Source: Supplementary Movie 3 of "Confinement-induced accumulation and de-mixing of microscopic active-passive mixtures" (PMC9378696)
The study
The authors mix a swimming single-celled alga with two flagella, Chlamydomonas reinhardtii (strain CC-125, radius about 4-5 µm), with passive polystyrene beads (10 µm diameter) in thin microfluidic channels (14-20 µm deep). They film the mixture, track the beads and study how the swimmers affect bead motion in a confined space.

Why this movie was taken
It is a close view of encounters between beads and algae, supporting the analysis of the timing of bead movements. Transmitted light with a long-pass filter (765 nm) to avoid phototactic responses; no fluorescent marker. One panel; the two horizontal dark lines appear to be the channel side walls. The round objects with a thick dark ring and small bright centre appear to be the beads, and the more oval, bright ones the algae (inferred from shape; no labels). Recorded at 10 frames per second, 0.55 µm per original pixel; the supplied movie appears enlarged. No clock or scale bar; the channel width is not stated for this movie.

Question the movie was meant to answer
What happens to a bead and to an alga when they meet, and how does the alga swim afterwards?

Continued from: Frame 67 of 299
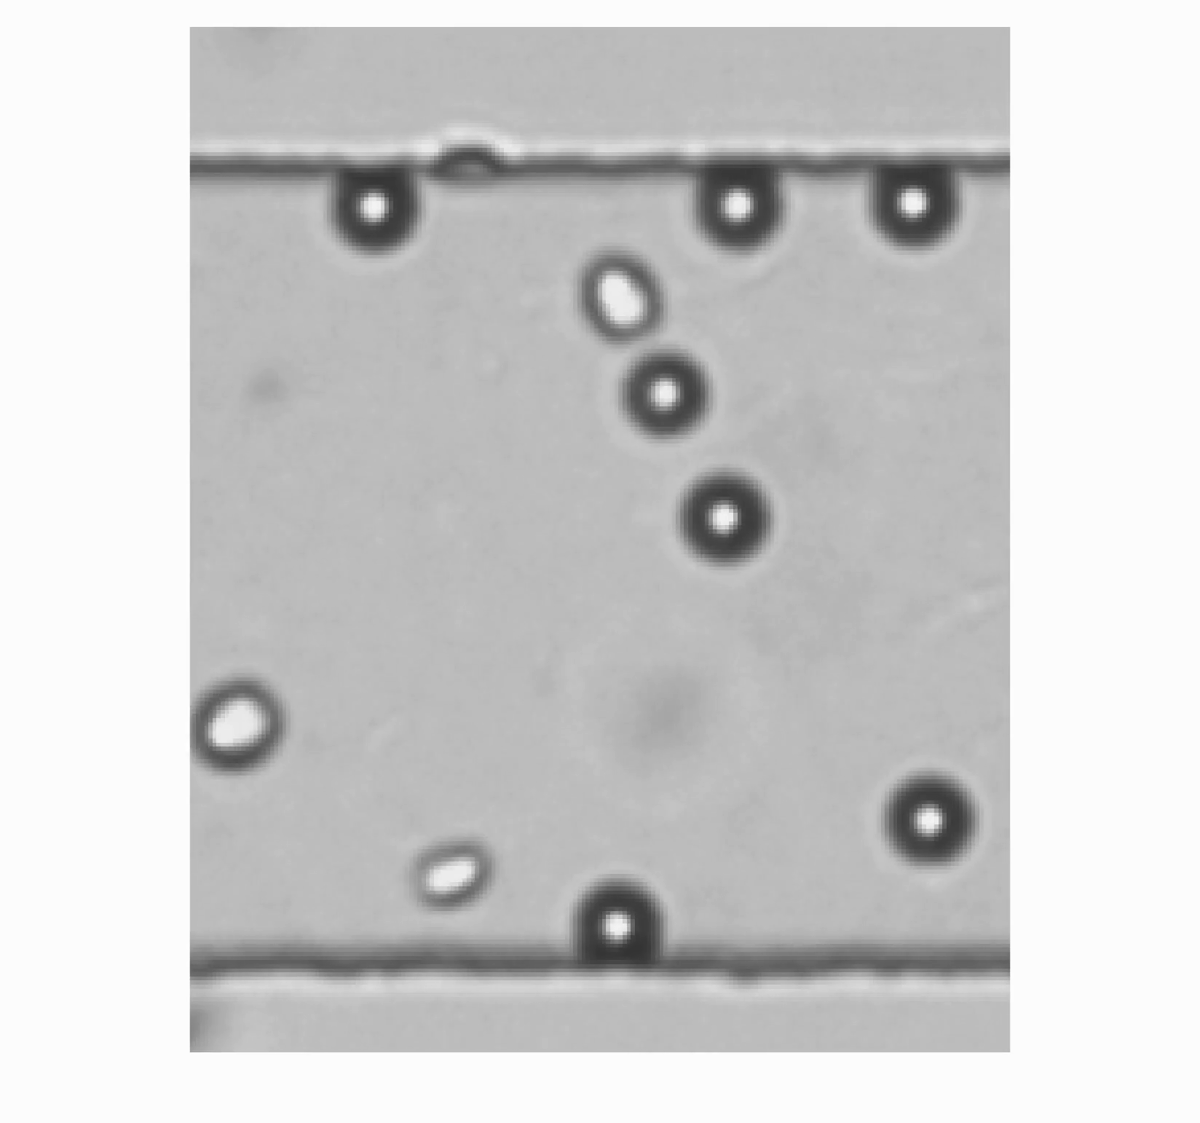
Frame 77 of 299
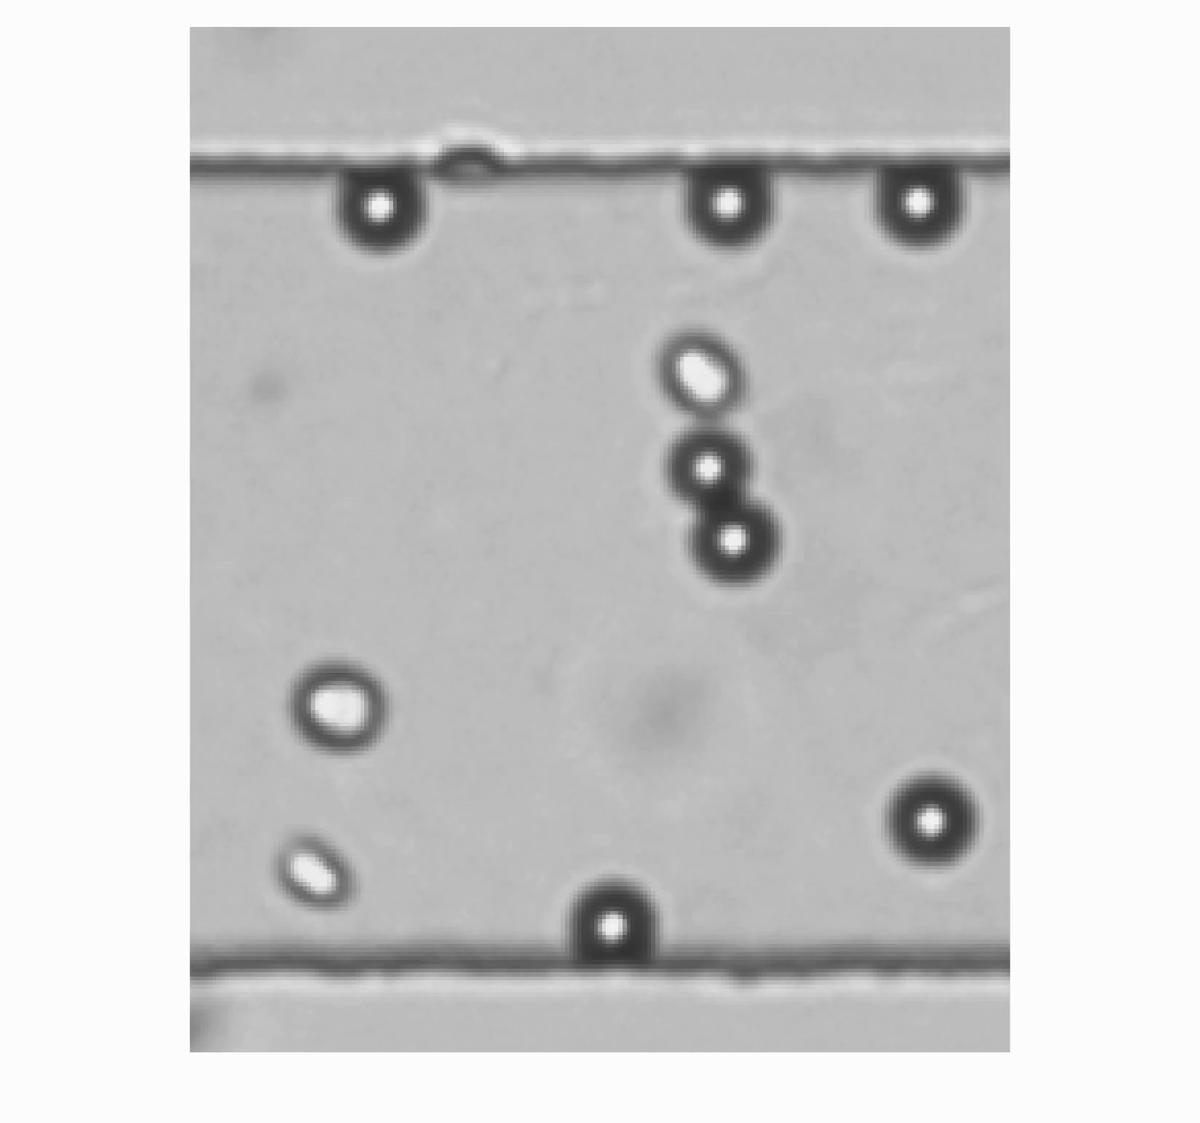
The first alga now drives its bead ahead of it, a sustained push rather than a brief jostle. Over 1 s the cell advances about 15 µm and the bead about 12 µm, with their spacing almost constant after the cell closes in to about 12.5 µm between centres, which probably leaves a gap of 2–3 µm. Its unresolved flagella, the squeezed fluid or the body transmit the force. The bead closes on the lower one, which creeps about 2 µm until the two are nearly touching, then shifts faster, so force passes from bead to bead. This corrects my earlier claim that beads are never carried cargo. The push is becoming off-centre, and the cell may soon slip past.

The narrow alga veers off the far side wall with its body still about 7 µm short, turning by roughly 60° and slowing from about 22 to 12 µm/s. Flagella about 11 µm long (PMC8758135) could reach that wall, and flagellar contact is known to scatter *Chlamydomonas*.

Neighbouring wall-side beads creep in opposite directions, weakening the idea of uniform drift.

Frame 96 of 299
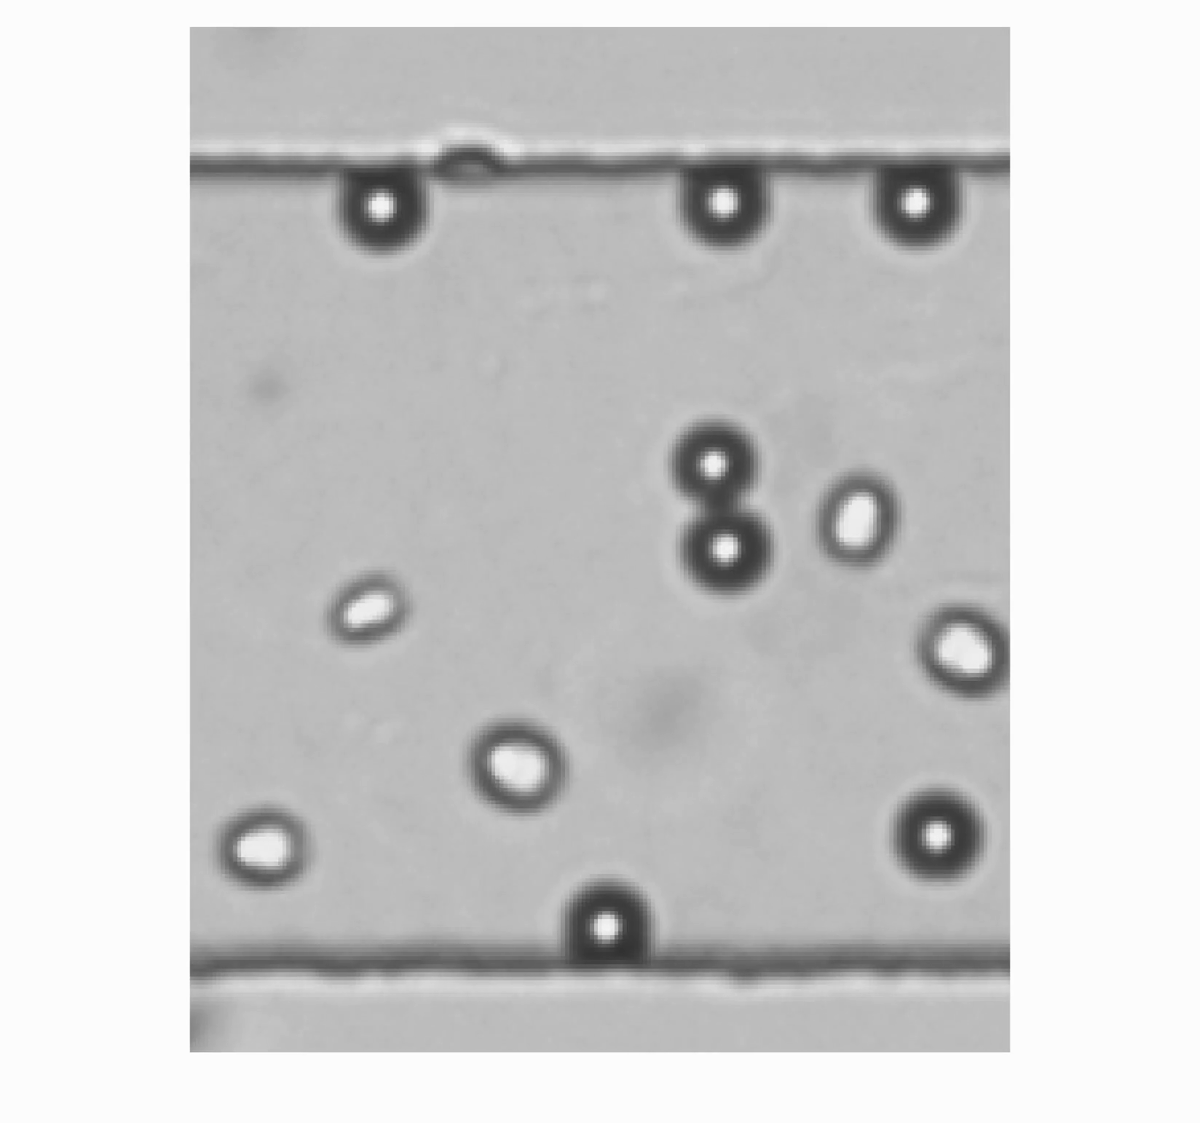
The first alga's push fails because it is off-centre. The bead pair advances about 2 µm in the first 0.4 s and stalls as the cell slides over the upper bead's flank. The alga then breaks free, speeding up from about 13 to 19 µm/s as it curves around the pair and its body swings by more than 80°. The upper bead backs up about 3 µm as the cell passes, and the pair's axis turns about 15°. Flow from the beating flagella probably does this, as the bodies no longer touch. Pushing thus needs alignment, and the cell swims on unimpaired.

A newcomer enters beside the lone bead that the narrow alga jostled earlier; that bead had sat still for about 1 s and now moves about 2 µm away while about 25 µm separates their centres. That timing favours long-range flow over uniform drift. Another alga enters along the far side wall.

The narrow alga leaves the wall, reaching 30 µm/s or more, and passes about 17 µm from the largest alga, whose path bends away by some 40° without body contact while its body hardly turns. Flow coupling is therefore likely, though a spontaneous turn is possible.

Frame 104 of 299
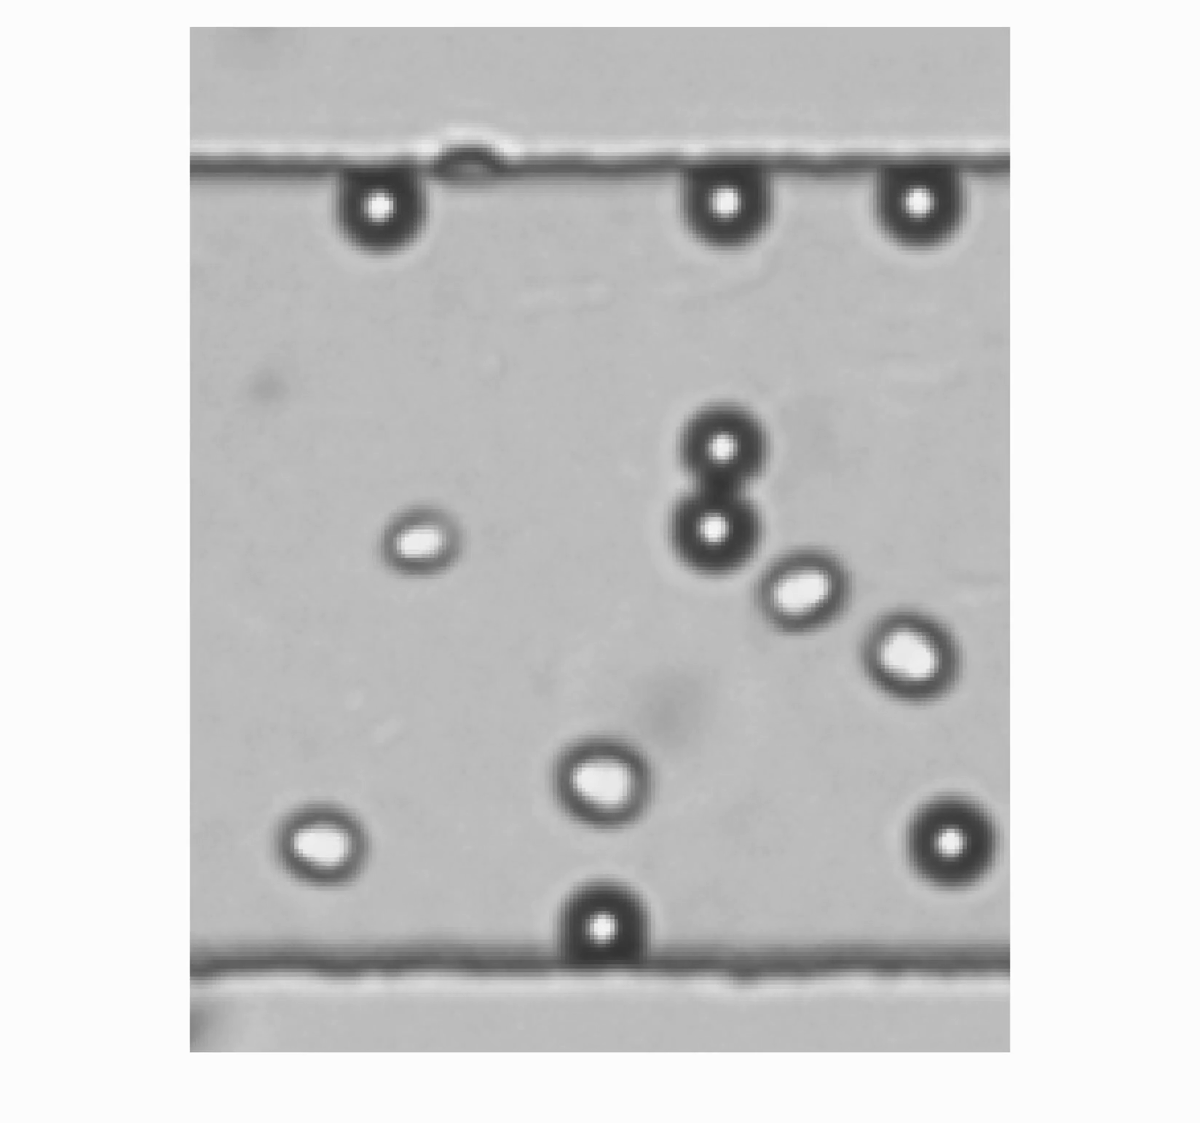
The first alga has not finished with the bead pair, so my last note closed that meeting too early. It curls round the lower bead at roughly 16 µm/s, its body rotating about 50° with its path, and narrows the gap to about 5 µm. The pair moves 2.5–3 µm roughly opposite to the cell's travel and turns about 14° as a unit, partly undoing the earlier push. Backward flow from unresolved flagella, or brief flagellar contact, probably drives this; adhesion or slowly draining fluid may keep the beads together, with only about 1 µm between their surfaces.

The newcomer crosses inward at about 9 µm/s, trailing the first alga, while the lone bead shifts about 2 µm, broadly away from it, again without body contact. By contrast, the far-wall bead moves only half a micrometre as the largest alga approaches to within about 19 µm, centre to centre; wall drag or adhesion may hold it.

The narrow alga veers and swings back in open fluid, another turn without a bead.

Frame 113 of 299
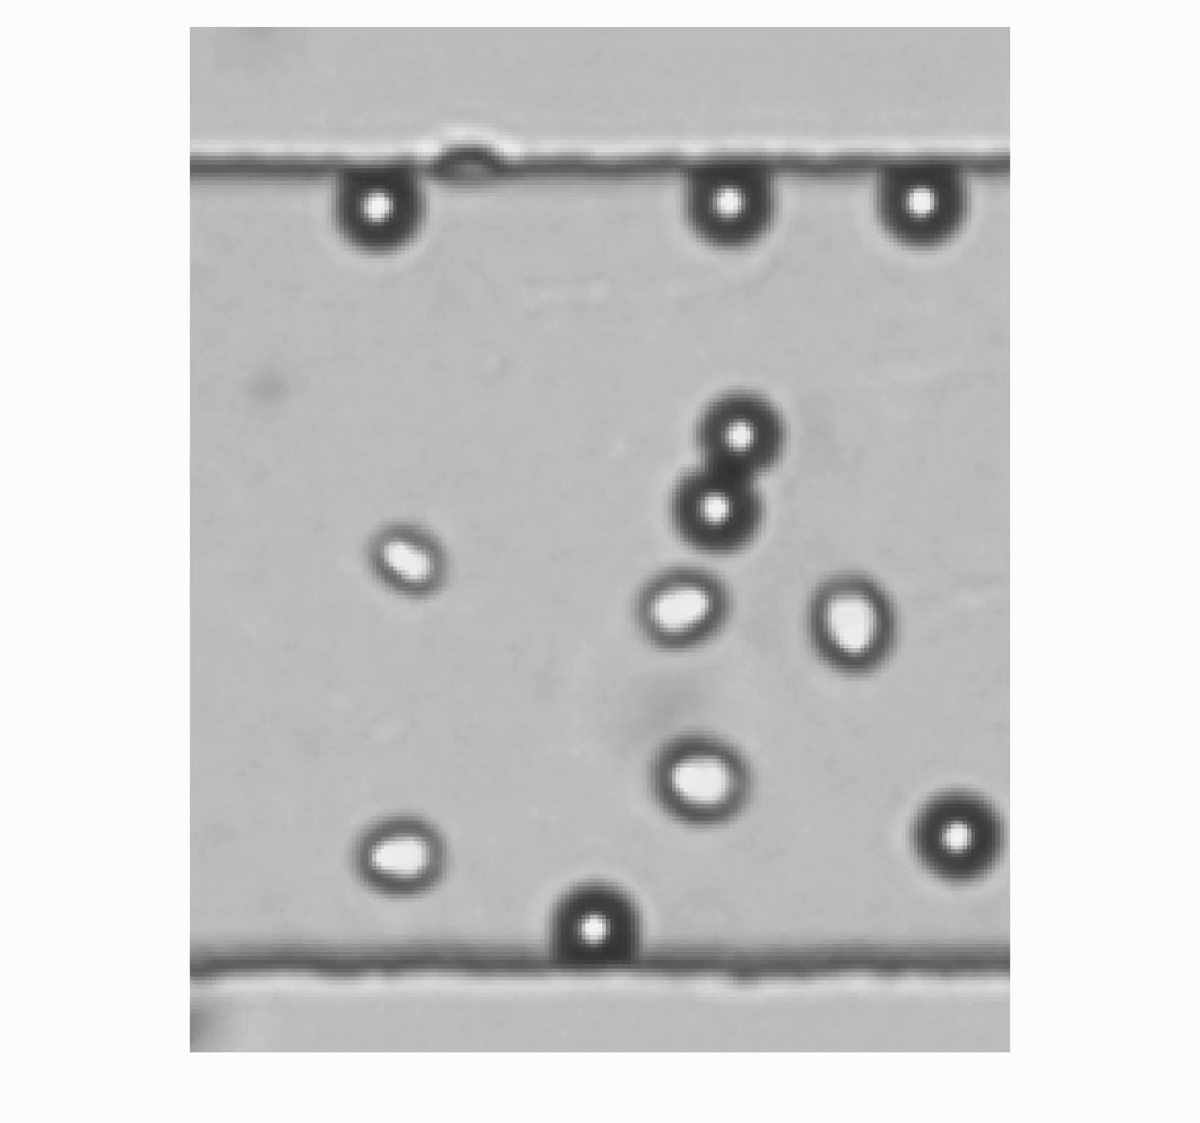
The first alga passes the bead pair without body contact and ends the meeting by leaving. It crosses just on the far-wall side of the lower bead at a steady 18 µm/s, its gap narrowing to perhaps 3 µm and then widening. Both beads move about 3 µm, mainly away from its path, and their axis turns about 13°. Nearly all this happens in the first 0.5 s, then the pair stalls while the cell is still close. Force therefore depends on position and orientation as well as distance. Outward flow from the beating flagella or a brief flagellar touch could explain it.

The largest alga passes the far-wall bead at about 15 µm/s, and that bead slides roughly 1 µm the opposite way. It is not stuck, so the adhesion I suggested is unlikely to be firm.

The narrow alga swims a tight loop about 8–12 µm across at roughly 30 µm/s, turning some 250° far from any bead. Unequal beating of its two flagella is the probable cause.

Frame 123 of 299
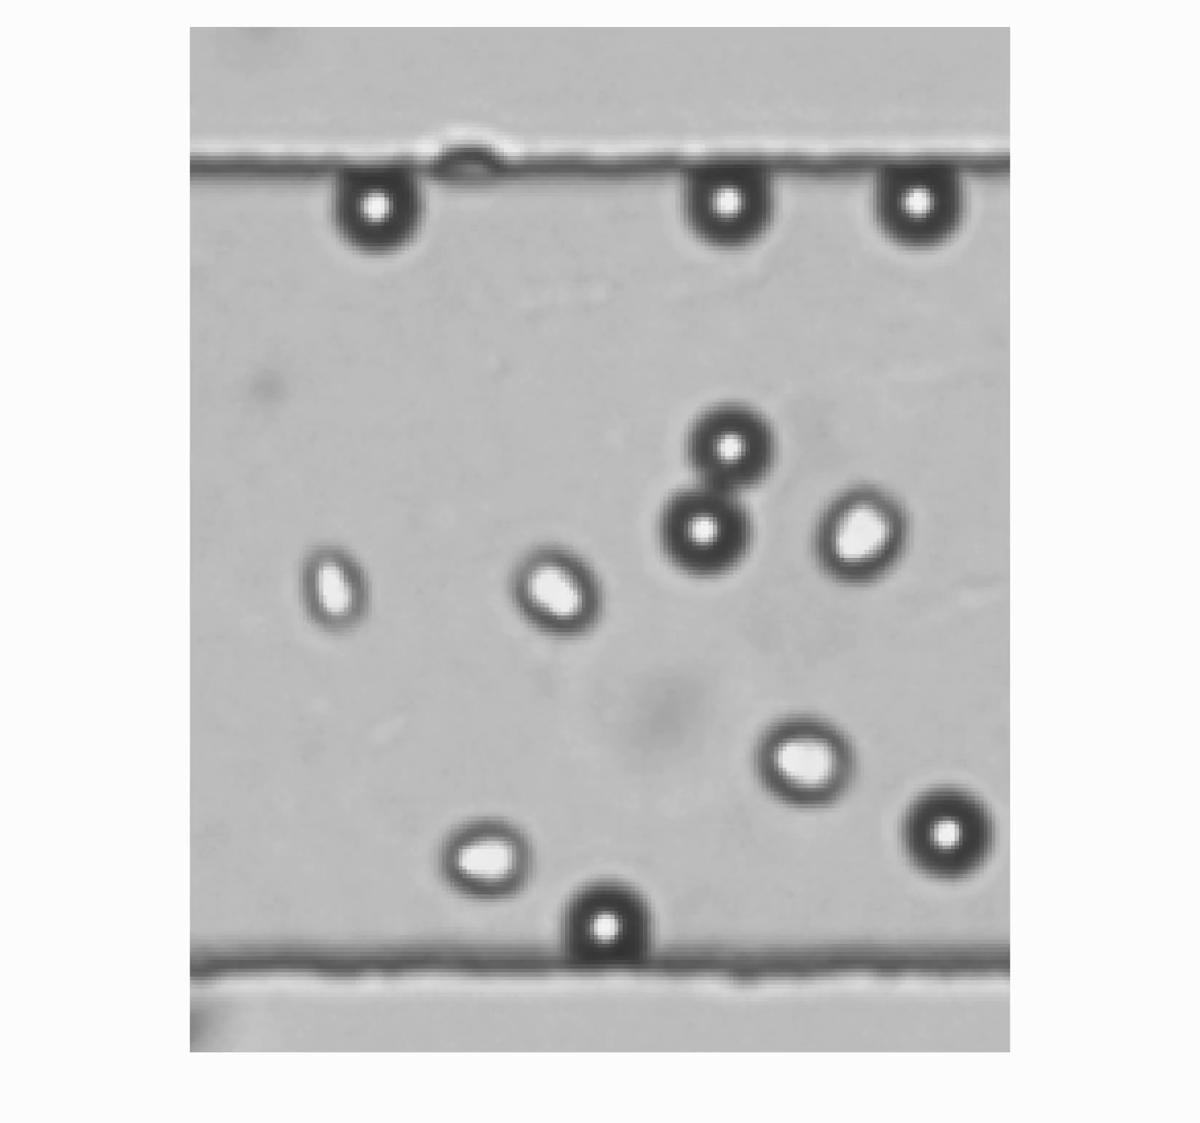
The first alga leaves its meeting with swimming intact: it keeps about 18 µm/s while its body turns roughly 65° and its path bends away from the far side wall. The lower bead follows about 3 µm into the space it vacated, the upper one about 2 µm. Returning fluid probably draws them, and the newcomer, coming alongside at about 12 µm/s, may add the later sideways shift. Their spacing grows by more than 1 µm, so the adhesion I suggested must be weak or absent.

Two beads respond differently to approaching cells. The far-wall bead reverses and slides nearly 2 µm ahead of another alga while their centres are still more than 18 µm apart. The lone bead creeps about 1.5 µm toward the largest alga, whose centre is over 20 µm away. Flow direction therefore probably depends on distance and on each cell's orientation and neighbours; in other work a swimming cell's forward flow ends at a stagnation point, about 21 µm ahead in weak confinement and 11 µm in strong (PMC8758135).

The narrow alga turns through some 300° at about 35 µm/s, away from any bead, so looping is part of its own swimming.

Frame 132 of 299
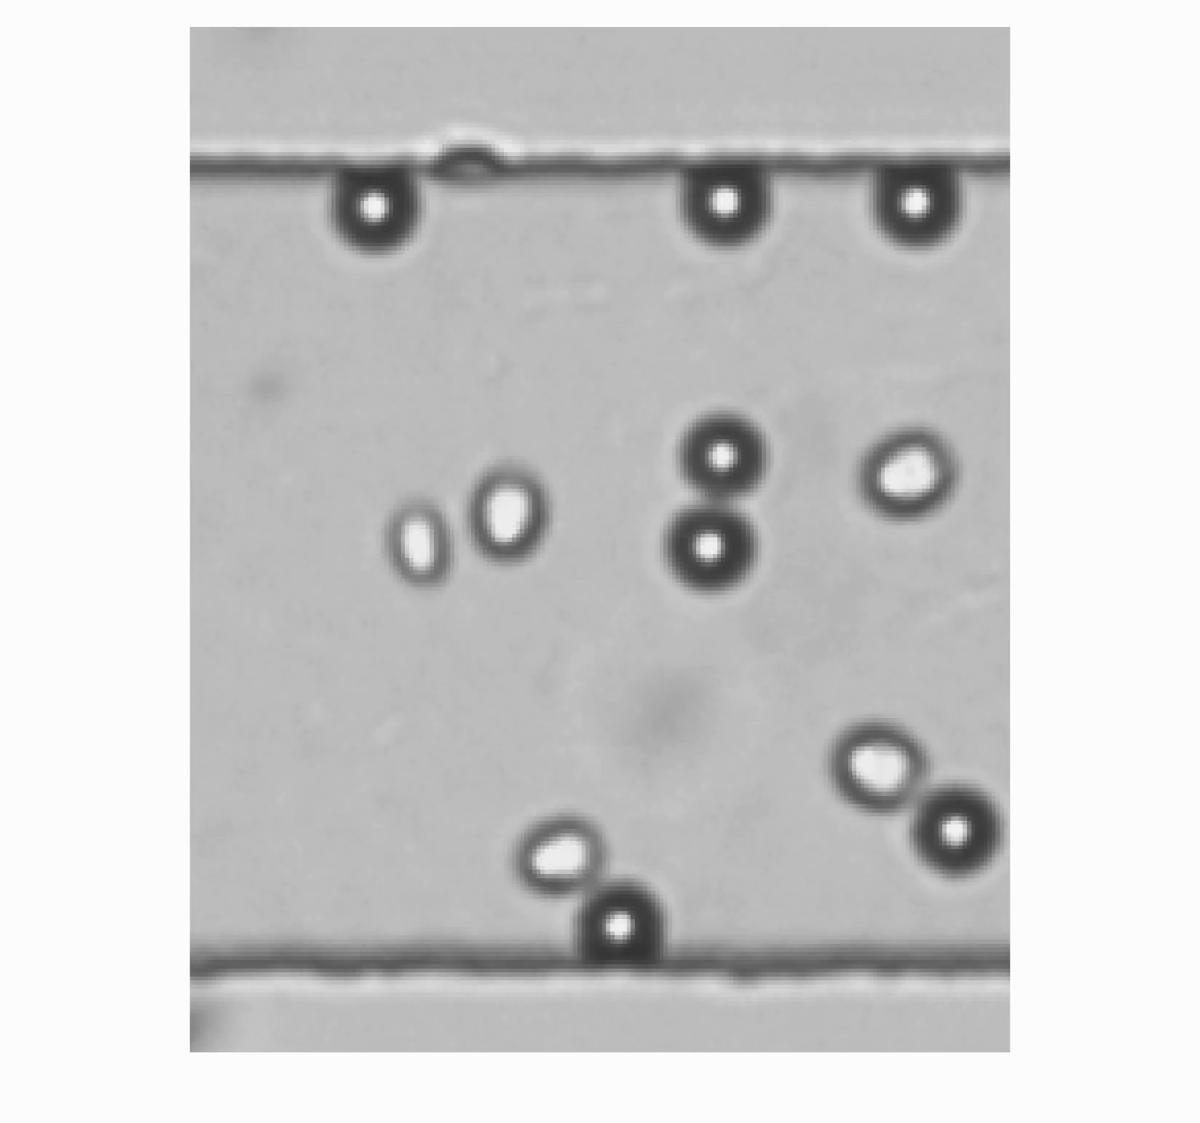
Two algae reach beads together, and neither bead moves as fast as its partner. The largest alga approaches the lone bead at about 11 µm/s; that bead, which had crept toward it, stalls, then retreats about 1.5 µm once their centres are within about 15 µm. The change suggests that longer-range flow gives way to pushing by unresolved flagella or squeezed fluid. The reversal lies between the stagnation distances, 11 and 21 µm ahead of the cell, measured in tighter and looser confinement (PMC8758135). The far-wall bead slides nearly 2 µm ahead of its alga, beginning before their outlines meet, while the cell's body tilts only about 10° away from the wall. That push is off-centre, so the cell may soon slip over the bead.

The narrow alga makes a near U-turn beside the first alga, slowing from more than 30 to about 9 µm/s before speeding up almost parallel to it. Their centres never come closer than about 12.5 µm, so the bodies do not meet; flagellar contact or flow coupling is possible, but this cell also loops alone. The newcomer leaves the bead pair at about 12 µm/s, while the pair drifts about 2 µm toward the far side wall, consistent with backward flow from departing cells.

